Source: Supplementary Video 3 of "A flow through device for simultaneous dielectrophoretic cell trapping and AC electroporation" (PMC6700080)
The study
The authors build a flow-through chip with gold half-ring electrodes and nearby ground lines in a channel 1 mm wide and 70 µm tall. They test whether one AC signal can both act on cells by dielectrophoresis (a force on cells in a non-uniform electric field) and electroporate them.

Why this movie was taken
It tests the device with living cells after tests with polystyrene particles. HEK-293 human embryonic kidney cells, in the paper's experiments suspended in 7% sucrose solution, are pumped through at 20 nL/min with the field on (5 Vpp printed on the frames; 7 kHz in the text). Single view on an epifluorescence microscope; the large dark shape is the half-ring electrode, inner radius 75 µm. The image is green; the paper uses Calcein AM (green, live-cell dye) elsewhere, but does not say whether it is used here, or whether the lighting is changed during the movie. No clock or scale bar; frame interval not stated.

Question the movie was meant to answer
How do HEK-293 cells carried by the flow move and distribute around the half-ring electrode while the AC field is applied?

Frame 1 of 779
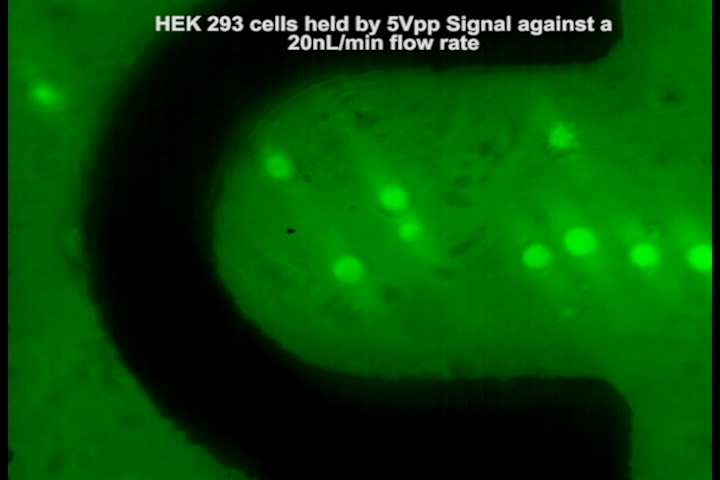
HEK-293 cells, normally adherent, are here rounded single bodies suspended in fluid, each an electrically insulating membrane around salty cytoplasm. The pump carries them at about 5 µm/s on average (calculated from flow rate and channel section), so roughly a piconewton or less of drag acts on each. The AC field charges their membranes and polarizes them. In low-conductivity sucrose at kilohertz frequencies, intact cells are generally less polarizable than the medium and are pushed away from strong field near electrode edges (negative dielectrophoresis). The experiment asks whether this force can compete with drag, and where the cells settle.

At the start, four bright cells lie within the half-ring's bay and four more are strung along its midline at and beyond the open mouth. Most stand clear of the metal edges, as repulsion would predict, though one sits near the inner curve and another lies outside the arc. Scaled to the electrode, they are about 14 µm across, and their smooth, round outlines suggest intact cells. If the signal is calcein, its retention would support that. One body near an arm is ragged, perhaps a damaged cell or small clump. A single frame cannot show whether any cell is held, or which way the fluid moves.

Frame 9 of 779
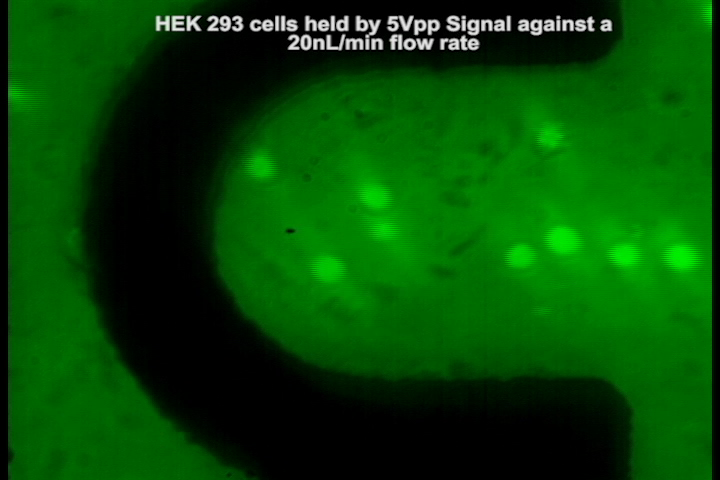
The flow is carrying the HEK-293 cells in through the half-ring's open mouth toward its closed arc, so drag still outweighs any opposing dielectrophoretic force here. Every bright cell advances the same way, mostly 7 to 12 µm (scaled to the electrode), while marks on the chip floor stay put. The cell nearest the inner curve moves about as far as its neighbours, without evident slowing or sideways deflection. Repulsion falls steeply with distance from the metal edge, so it may simply not be close enough yet. Their earlier clearance from the metal therefore reflected cells in transit, not settled positions.

The cell outside the arc lies downstream and travels farthest, about 14 µm, though its route there was not seen. The fainter, blurrier cells also tend to outrun sharp ones, closing the gap within the central pair. Probably they ride at a different height, nearer the faster mid-depth flow, while the slow ragged body may lie near a wall.

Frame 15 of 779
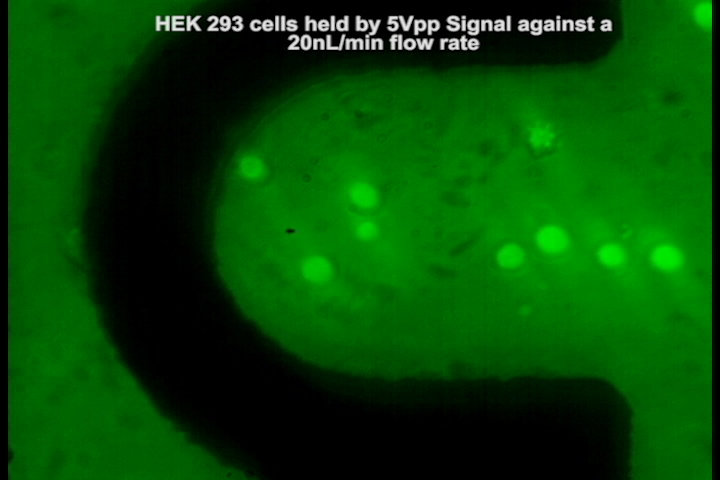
The flow still drives the HEK-293 cells toward the closed arc, and none is held yet, but their speeds are now spreading out. The leading cell, by the inner curve, advances only about 4 µm, coming within roughly half a cell diameter of the metal edge. The midline cells advance about 5 to 8 µm, most at the rear, so the file is closing up. This gradient is what repulsion building toward the electrode would produce, though cells at different heights, in slower or faster fluid, could look the same.

A tiny speck near the mouth and the smaller cell of the central pair both travel about 8 µm, more than most larger cells nearby. Dielectrophoretic force scales with volume but drag with radius, so small bodies should be slowed less; height remains an alternative.

The cell outside the arc has been swept out of view downstream. The slow ragged body now appears knobbly, perhaps a blebbing cell or a clump of fragments.

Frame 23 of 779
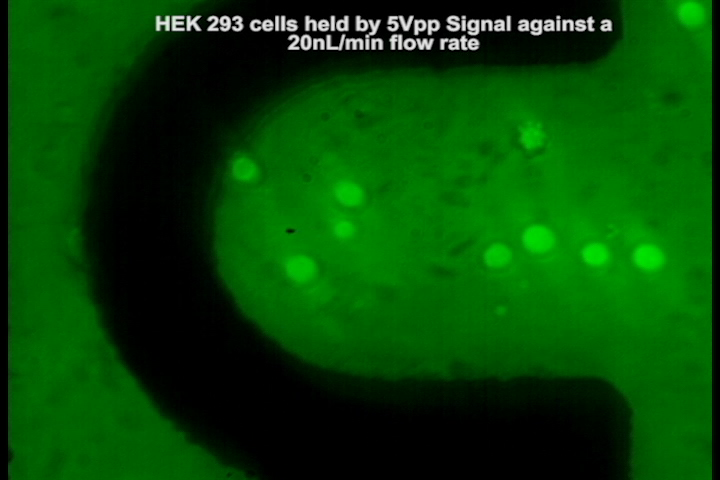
The HEK-293 cells are slowing but still drift toward the arc, so drag still exceeds whatever opposes it. The leading cell adds only about 3.5 µm over a slightly longer interval than before and now almost abuts the metal edge. Its round outline persists, but continued creep means it is not yet held. Growing repulsion would slow it like this; wall drag could contribute.

The smaller cell of the central pair overtakes its larger neighbour, moving about 11 µm against 7, and the tiny speck also covers nearly 12. Both results fit weaker dielectrophoresis on smaller bodies, though height is not excluded.

The midline file keeps closing up, its front cells advancing about 6 µm and its rear ones 8. Yet the larger cells deeper in the bay move 7 to 8 µm, so my earlier picture of repulsion rising steadily toward the arc is too simple. Probably field strength varies around the mouth, or the cells occupy different flow layers.

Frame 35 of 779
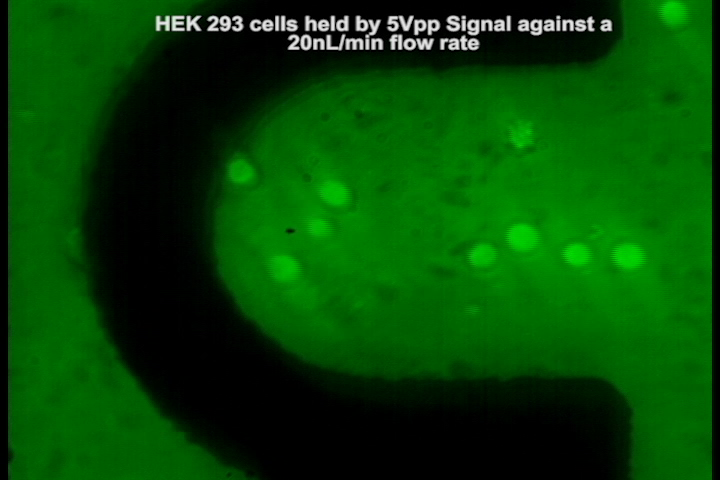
The leading HEK-293 cell has almost stopped beside the metal edge, creeping only about 2 µm while other intact cells advance about 7 to 12 µm. Its speed per frame falls to little more than a third of the previous interval's. Attraction to the strong edge field should have pulled it in faster, so this stall fits negative dielectrophoresis nearly balancing drag. Contact with a wall could also brake it, so holding is not yet proven.

The other cells slow as well, by roughly a fifth to a third per frame, and so does the tiny speck, which should feel little dielectrophoresis. That weakens my earlier reading of the general slowing as repulsion: the flow itself is probably easing, with an added effect on the leader.

The midline file still tightens, about 7 µm at the front against 10 at the rear, and the smaller central cell moves clear of its neighbour. The cells' late comb-like edges are interlacing, not membrane damage.

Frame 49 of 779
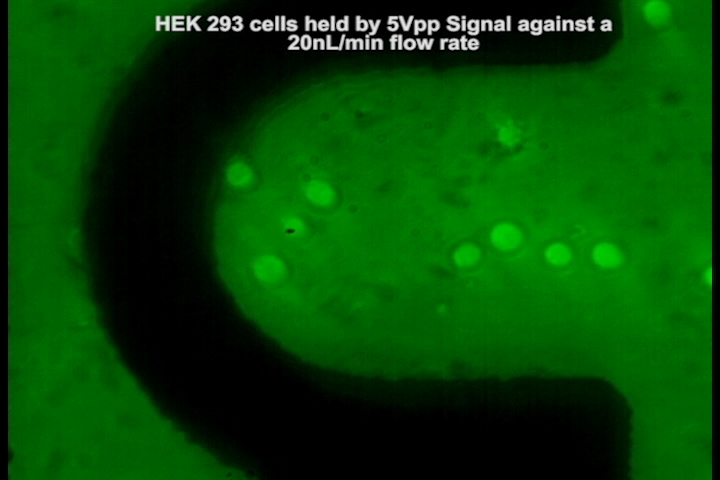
The leading HEK-293 cell has stopped closing on the electrode and is instead sliding slowly along its inner edge toward the arc's midline, less than 2 µm. That path is what repulsion would produce if it balanced the push into the metal but left the along-edge component of drag unopposed. Sliding argues against firm adhesion, though loose wall contact remains possible.

The fluid no longer appears to be easing: the tiny speck, which should feel little dielectrophoresis, keeps its speed at about 1.0 µm per frame and covers about 14 µm. Several cells nevertheless lose roughly a sixth to a fifth of their average speed, including the upper and smaller bay cells and the front of the midline file, while others hold theirs. This uneven slowing is a first hint of a force acting on cells beyond the flow, though a cell sinking into a slower layer would look similar. The smaller bay cell covers about 11 µm, while the two larger bay cells manage only about 6 to 8, repeating the earlier size trend with height still unresolved.

The midline file tightens slightly more, with about 7 µm travelled at the front and 10 to 11 at the rear, and another cell is arriving from upstream. Cell outlines stay smooth, with no visible sign of lysis.

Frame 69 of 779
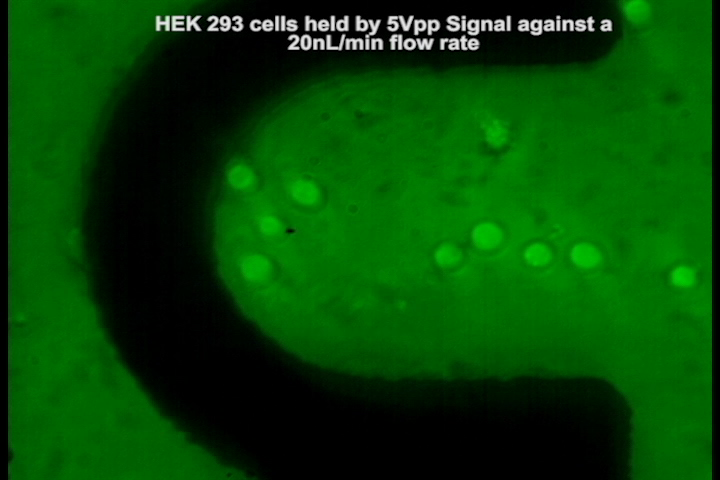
The field is now probably slowing the intact HEK-293 cells beyond any change in the fluid. The tiny speck loses only about an eighth of its speed per frame, covering about 18 µm, while most midline cells slow by roughly a quarter to a third and the cells deep in the bay by about a quarter to two-fifths. The front midline cell hardly slows, so the effect is not uniform along the file. The contrast with the speck fits volume-dependent repulsion, although the speck may ride in a faster layer. A faint particle downstream of the arc travels about 30 µm, showing that fluid is still moving there.

The leading cell shifts only about 1 µm along the inner edge and gets no closer to the metal: nearly stationary, though wall contact is not excluded. The lower bay cell is slowing within about half a cell diameter of the arc, probably entering the same repulsive zone. The smaller bay cell still outpaces its larger neighbours, about 11 µm against 7. Upstream, another cell enters the mouth at about 11 to 13 µm, so cells are delivered faster than the file ahead advances.

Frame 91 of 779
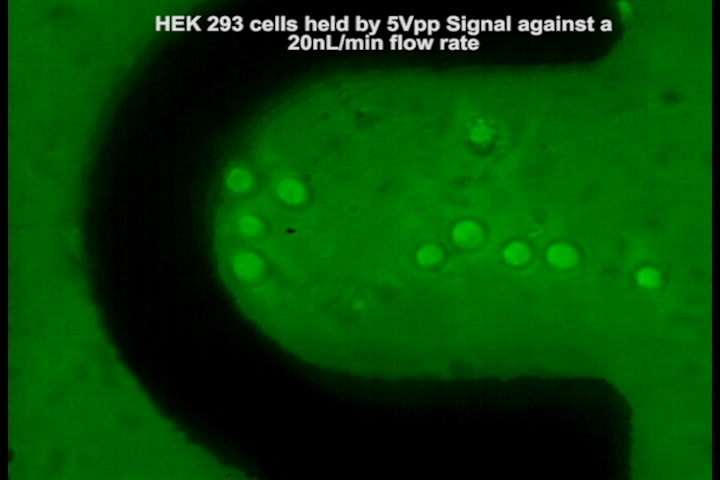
The HEK-293 cells deepest in the bay are now collecting as a short curved row just inside the arc, which fits repulsion from the metal edge increasingly offsetting drag. The speck keeps its earlier speed, about 21 µm over a slightly longer interval, so the fluid has probably not slowed. The lower bay cell meanwhile covers only about 4 µm and the smaller bay cell about 9, both slower per frame. The leading cell adds about 2 µm, mainly along the edge toward the arc's midline, and the lower cell drifts slightly that way too. None is fully stationary, and wall drag could still contribute.

Supply from upstream continues: the midline file advances about 9 µm at its front and 11 at its rear, while the newcomer covers about 17 and gains on it.

A cell at one arm tip is disappearing from view behind the opaque metal. It is probably carried across the electrode at another height, so repulsion does not exclude every cell.

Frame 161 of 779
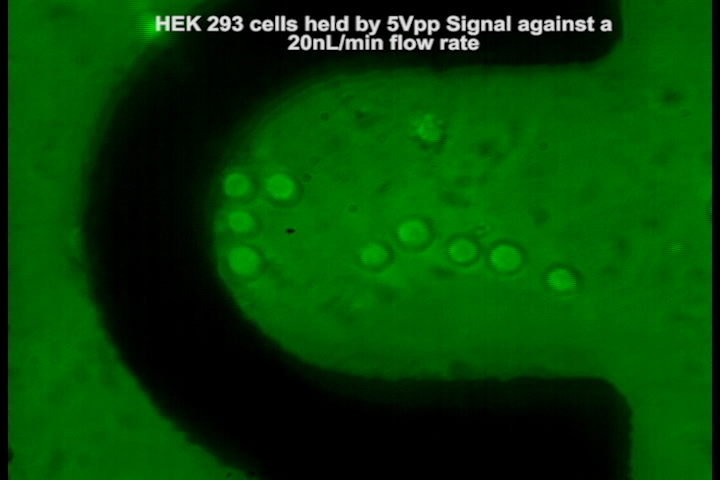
The half-ring is now effectively holding HEK-293 cells: the four deepest in the bay have almost stopped while fluid still carries others toward them. They shift only about 2 to 5 µm, mostly early on, whereas the midline file advances by about 25 µm, its front cell at its former average speed. A general loss of flow cannot explain that contrast. Repulsion balancing drag fits best, and several cells stalling together makes chance wall contact less likely.

Three held cells form an evenly spaced curve beside the arc, with small gaps between them. The fourth pauses upstream without touching metal or neighbour, so repulsion between polarized cells may help space them, though this is a guess. The newcomer covers about 40 µm, closing on the file's rear.

The cells' glow has weakened throughout, to about half its early level above background in the file. Cells beside the arc have faded no more than these, so bleaching of the dye fits better than leakage driven by the field at the metal, though leakage is not excluded. A much brighter body now shows at the electrode's outer, downstream edge; its route was unseen, so it is not evidence of escape from the trap.

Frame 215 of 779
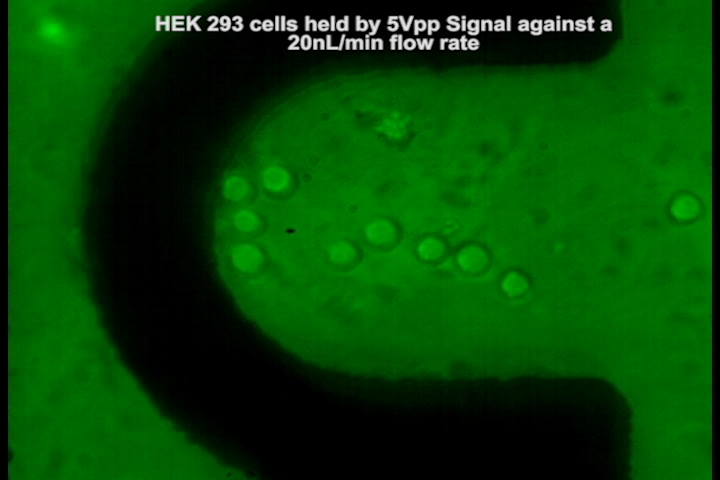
The trapped HEK-293 cells remain held but are rearranging as a soft group, so they are probably not stuck to a wall. Along the arc, the outer two of the three-cell row shift by about 1 to 2 µm, mainly toward its middle, while the middle cell moves about 3 µm away from the metal, against the flow. Neighbours converging on the midline may squeeze it outward, by contact or field-mediated repulsion. The fourth cell edges sideways around the row by about 4 µm and is gathering pace, so it is not truly held.

The midline file still advances about 14 to 16 µm, but about a quarter slower per frame. A speck entering the mouth covers about 1 µm per frame, near the earlier speck's speed, so fluid is still delivering cells; increasing repulsion fits, though height still confounds speed.

The ragged body advances about 15 µm, no faster than the file, so its damaged look brings no visible difference in braking here. Another intact cell has arrived upstream, yet creeps slowly even outside the mouth, perhaps near a wall. Downstream, the body from the outer edge is swept away, about twice as bright as the bay cells but already dimming. That argues against a general lighting change as the cause of the cells' fading; the metal may have shaded it from bleaching light.

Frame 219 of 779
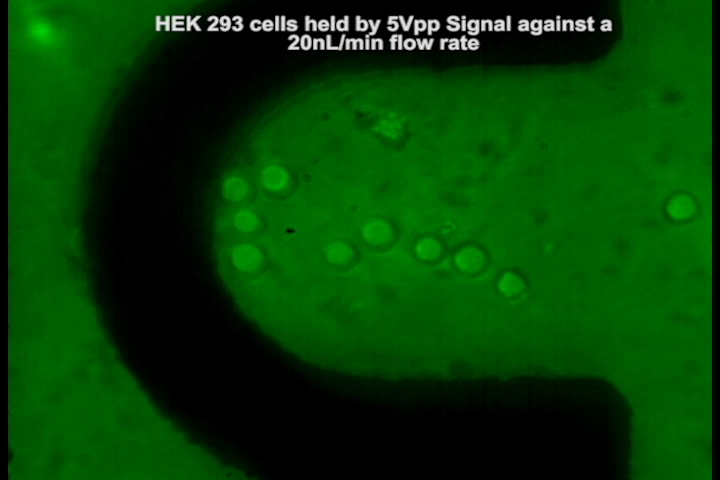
The half-ring goes on holding three HEK-293 cells beside the arc while fluid runs past them. Over this short interval each of the three shifts by only about 0.2 µm, within measurement error. The fourth moves about 0.6 µm, which matches its ongoing slow glide around the row, so it is being steered rather than held. Meanwhile the speck near the mouth covers 4 to 5 µm, and the bright body downstream of the arc about 5 µm. The held cells are therefore not still because the flow has stopped, which fits repulsion balancing drag, although wall friction could still help steady them.

The midline file, the ragged body and the upstream cell all creep on by about 1 to 2 µm. Cells and cell-free fluid dim together by roughly a tenth, so this is a dip in lighting and not a loss of dye. The held cells keep their round, smooth outlines, with no visible sign of lysis after this time in the field.

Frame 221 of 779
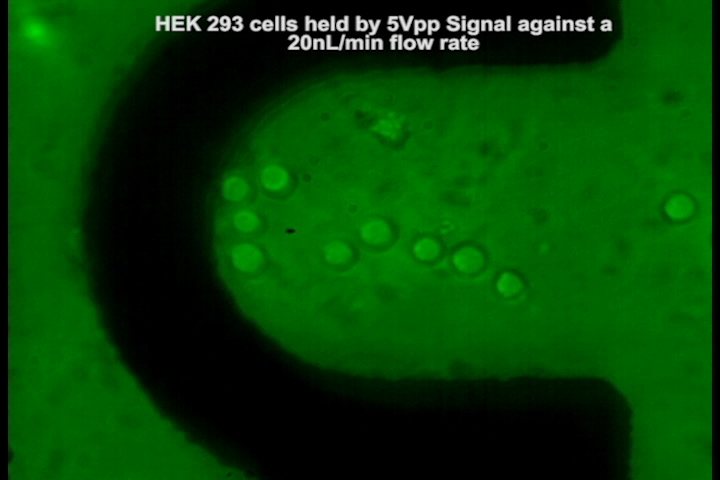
The trap is essentially unchanged over these two frames: the half-ring keeps its three HEK-293 cells beside the arc in place while fluid still moves around them. None of the three shifts measurably, and the fourth cell's slow glide is too small to resolve in so short a step. The midline file, the ragged body and the upstream cell each creep toward the arc by about 1 µm, the speck near the mouth covers about 2 µm, and the bright body downstream about 3 µm. These broadly match their previous per-frame speeds, so the balance between drag and probable dielectrophoretic repulsion has not visibly changed, though wall friction remains possible.

The partial recovery in brightness is shared by the cell-free fluid, so it comes from lighting or exposure and is not evidence of dye leaving or entering cells. Cell outlines remain round, showing no visible lysis; outline alone cannot rule out small membrane pores.

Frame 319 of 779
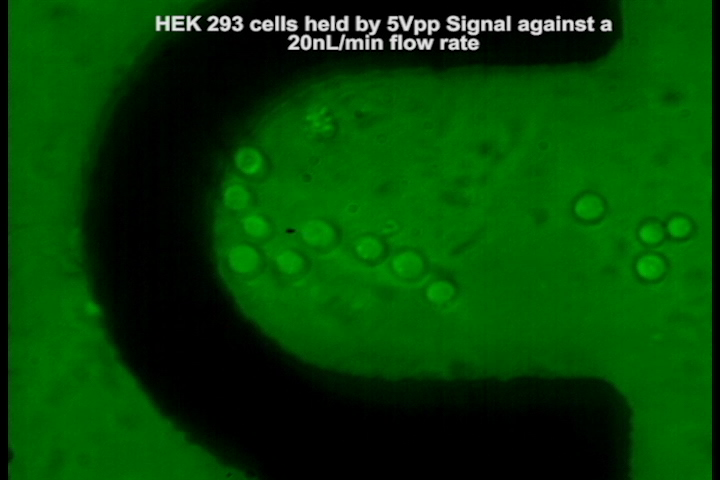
The trap is filling: held HEK-293 cells form a denser group, and the first of the file slows behind them. The fourth deep cell has kept gliding steadily around the row, about 14 µm, and now lies beside the arc as the row's outermost cell. Its neighbour slides about 4 µm along the metal, while the middle cell moves about 5 µm away from it, against the flow. Mobile cells repacking under repulsion and crowding fit this better than adhesion.

The front midline cell covers about 23 µm, keeping its pace for most of the interval and then dropping to about half over the last 25 frames as it nears the group. The cells behind it slow only slightly, and the upstream cell, which covers about 40 µm, keeps a steady pace throughout, so reduced flow is unlikely. Increasing electrode repulsion probably brakes the front cell, perhaps helped by held cells distorting the local field or flow.

Three more cells have arrived upstream. Intact cells remain round. The ragged body covers about 30 µm, more than the front of the file and about as much as its rear, so being ragged neither clearly slows nor frees it.

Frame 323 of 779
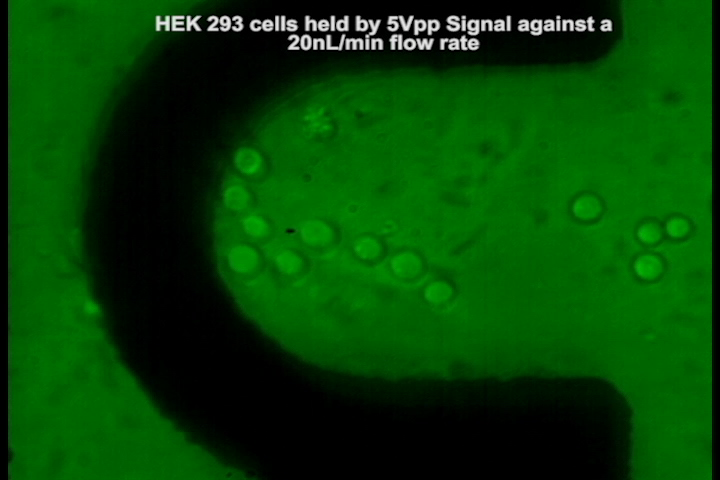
The trap holds steady over these four frames: the half-ring retains its HEK-293 cells along the arc while fluid continues to bring others in. The four cells nearest the metal shift by no more than about 0.5 µm, within measurement error, so the repacking described earlier neither continues measurably nor reverses.

The midline file creeps on by roughly 0.5 µm, its front cell least. The cell at the mouth and the three recent arrivals advance about 1 µm, and a faint speck near them covers about 3 µm. Fluid is therefore still moving while the deep cells stay put, which fits drag and probable dielectrophoretic repulsion remaining in balance, although the speck may ride in a faster layer and wall friction could still help steady the cells.

The arrivals keep their close grouping, so they probably share similar flow. Intact cells remain round, with no visible lysis, though their glow stays far weaker than at the start.

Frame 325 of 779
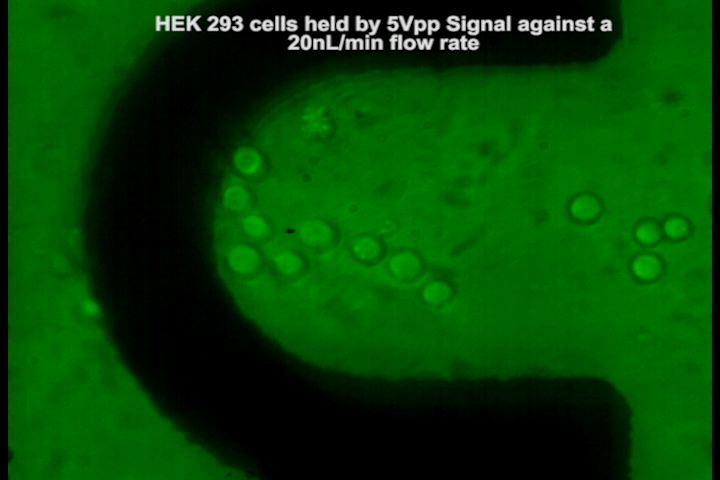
The half-ring's hold on its HEK-293 cells does not measurably change over these two frames. The four cells nearest the arc stay where they were, within measurement error, while cells farther upstream keep coming. The rear of the midline file, the cell at the mouth and the three grouped arrivals each advance by a little under 1 µm, and the front midline cell barely moves. A faint speck beside the arrivals covers perhaps 2 to 3 µm, so fluid is still passing through.

This keeps the pattern of motion fading toward the arc, as expected if dielectrophoretic repulsion is balancing drag there. So short a step adds no test of the alternatives, namely wall friction and differences in height. The held cells neither spread apart nor slip over the metal, and their smooth, round outlines show no visible swelling or lysis.

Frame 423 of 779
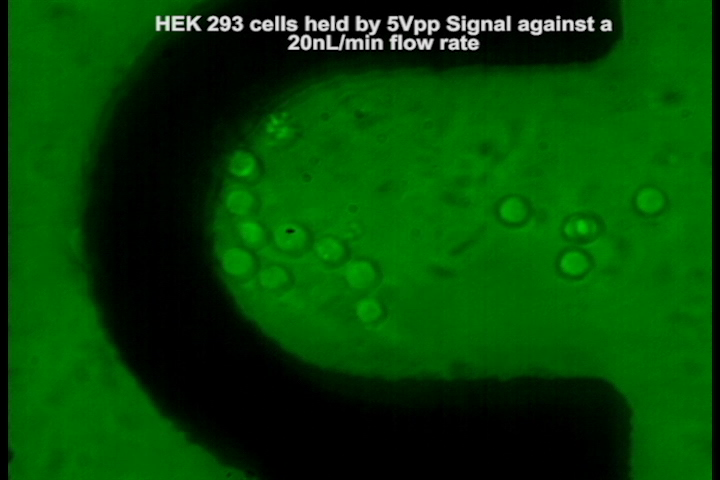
The half-ring is adding HEK-293 cells to its trapped group, with each arrival stopping farther from the metal. The four cells beside the arc shift only about 3 to 4 µm, while those behind advance roughly 11, 13, 17, 21 and 33 µm from front to rear, packing the file into a second layer. The mouth cell still covers about 34 µm and another enters view, so flow continues. Repulsion balancing drag, plus crowding, fits this queue; the front file cell veers sideways as it closes in, as a mobile cell would.

Two grouped arrivals now overlap in view without deflecting, so they probably ride at different heights. The ragged body slows near the arc, so damage has not clearly freed it from braking.

Downstream, three blurry bright bodies emerge one after another from behind the electrode's outer edge and are swept away, speeding up as they leave it. Every tracked bay cell remains, and no such body was seen crossing the bay beforehand, so these are not visible escapees. The metal hides their route: they may have been lodged or drifting beside it at another height.

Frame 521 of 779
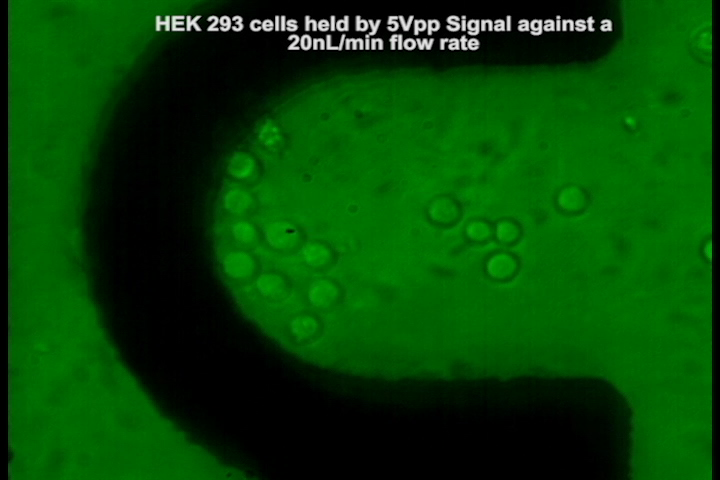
The half-ring is packing its catch into a cluster that follows the arc, with later HEK-293 cells filling space around the earlier ones. The four innermost cells shift only about 1 to 3 µm. Three cells behind them brake strongly, covering about 3, 3 and 7 µm, a third or less of their previous advance. The last two of the file still glide about 20 and 32 µm, veering around the cluster toward unoccupied arc. Cells upstream hold their pace at about 33 to 37 µm, so the flow has not failed. Repulsion plus crowding fits this local stalling; wall drag may contribute.

The two overlapping arrivals have separated: the smaller cell overtakes, covers roughly 50 µm, then nearly matches its neighbour's pace. They probably crossed at different heights; why it slowed is unclear, perhaps a change of height or interaction between polarized cells.

The ragged body slows to about 6 µm beside the row, so the trap probably retains it too. No tracked bay cell crosses the metal, and intact outlines stay round.

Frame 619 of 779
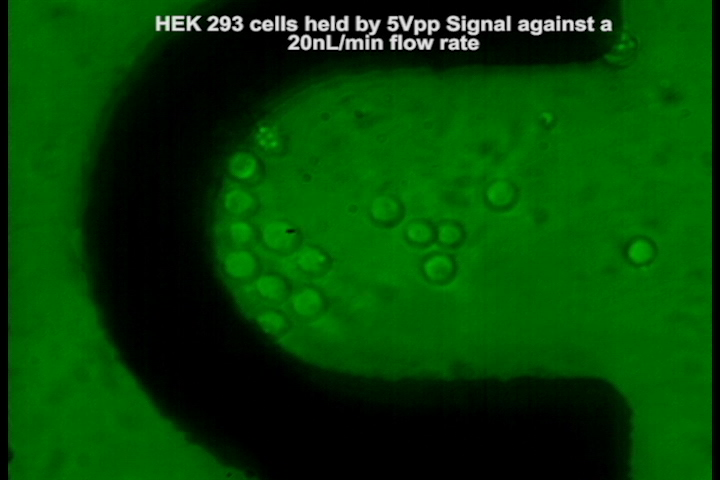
The half-ring now retains nearly its whole cluster, and its last HEK-293 cells are settling into the remaining gaps. The cells already along the arc shift by no more than about 2 µm. The file's final cell slides about 15 µm around the group, mostly early, then brakes against the arc, where the metal partly covers it. Its neighbour moves about 9 µm into the space it left. Repulsion need not keep cells fully clear of the edge; this one may sit at a different height, and wall friction could help stop it.

Braking also extends upstream: the next four cells cover about 27 to 30 µm, less than before, while those behind still make about 34 µm and a speck about 40 µm, so flow continues. Two of the four travel as a near-touching pair at constant spacing, perhaps because polarized cells attract along the field, though similar flow would suffice.

A blurred, ringed cell reaches an arm tip, probably at another height; its fate is unresolved. Intact outlines remain round.

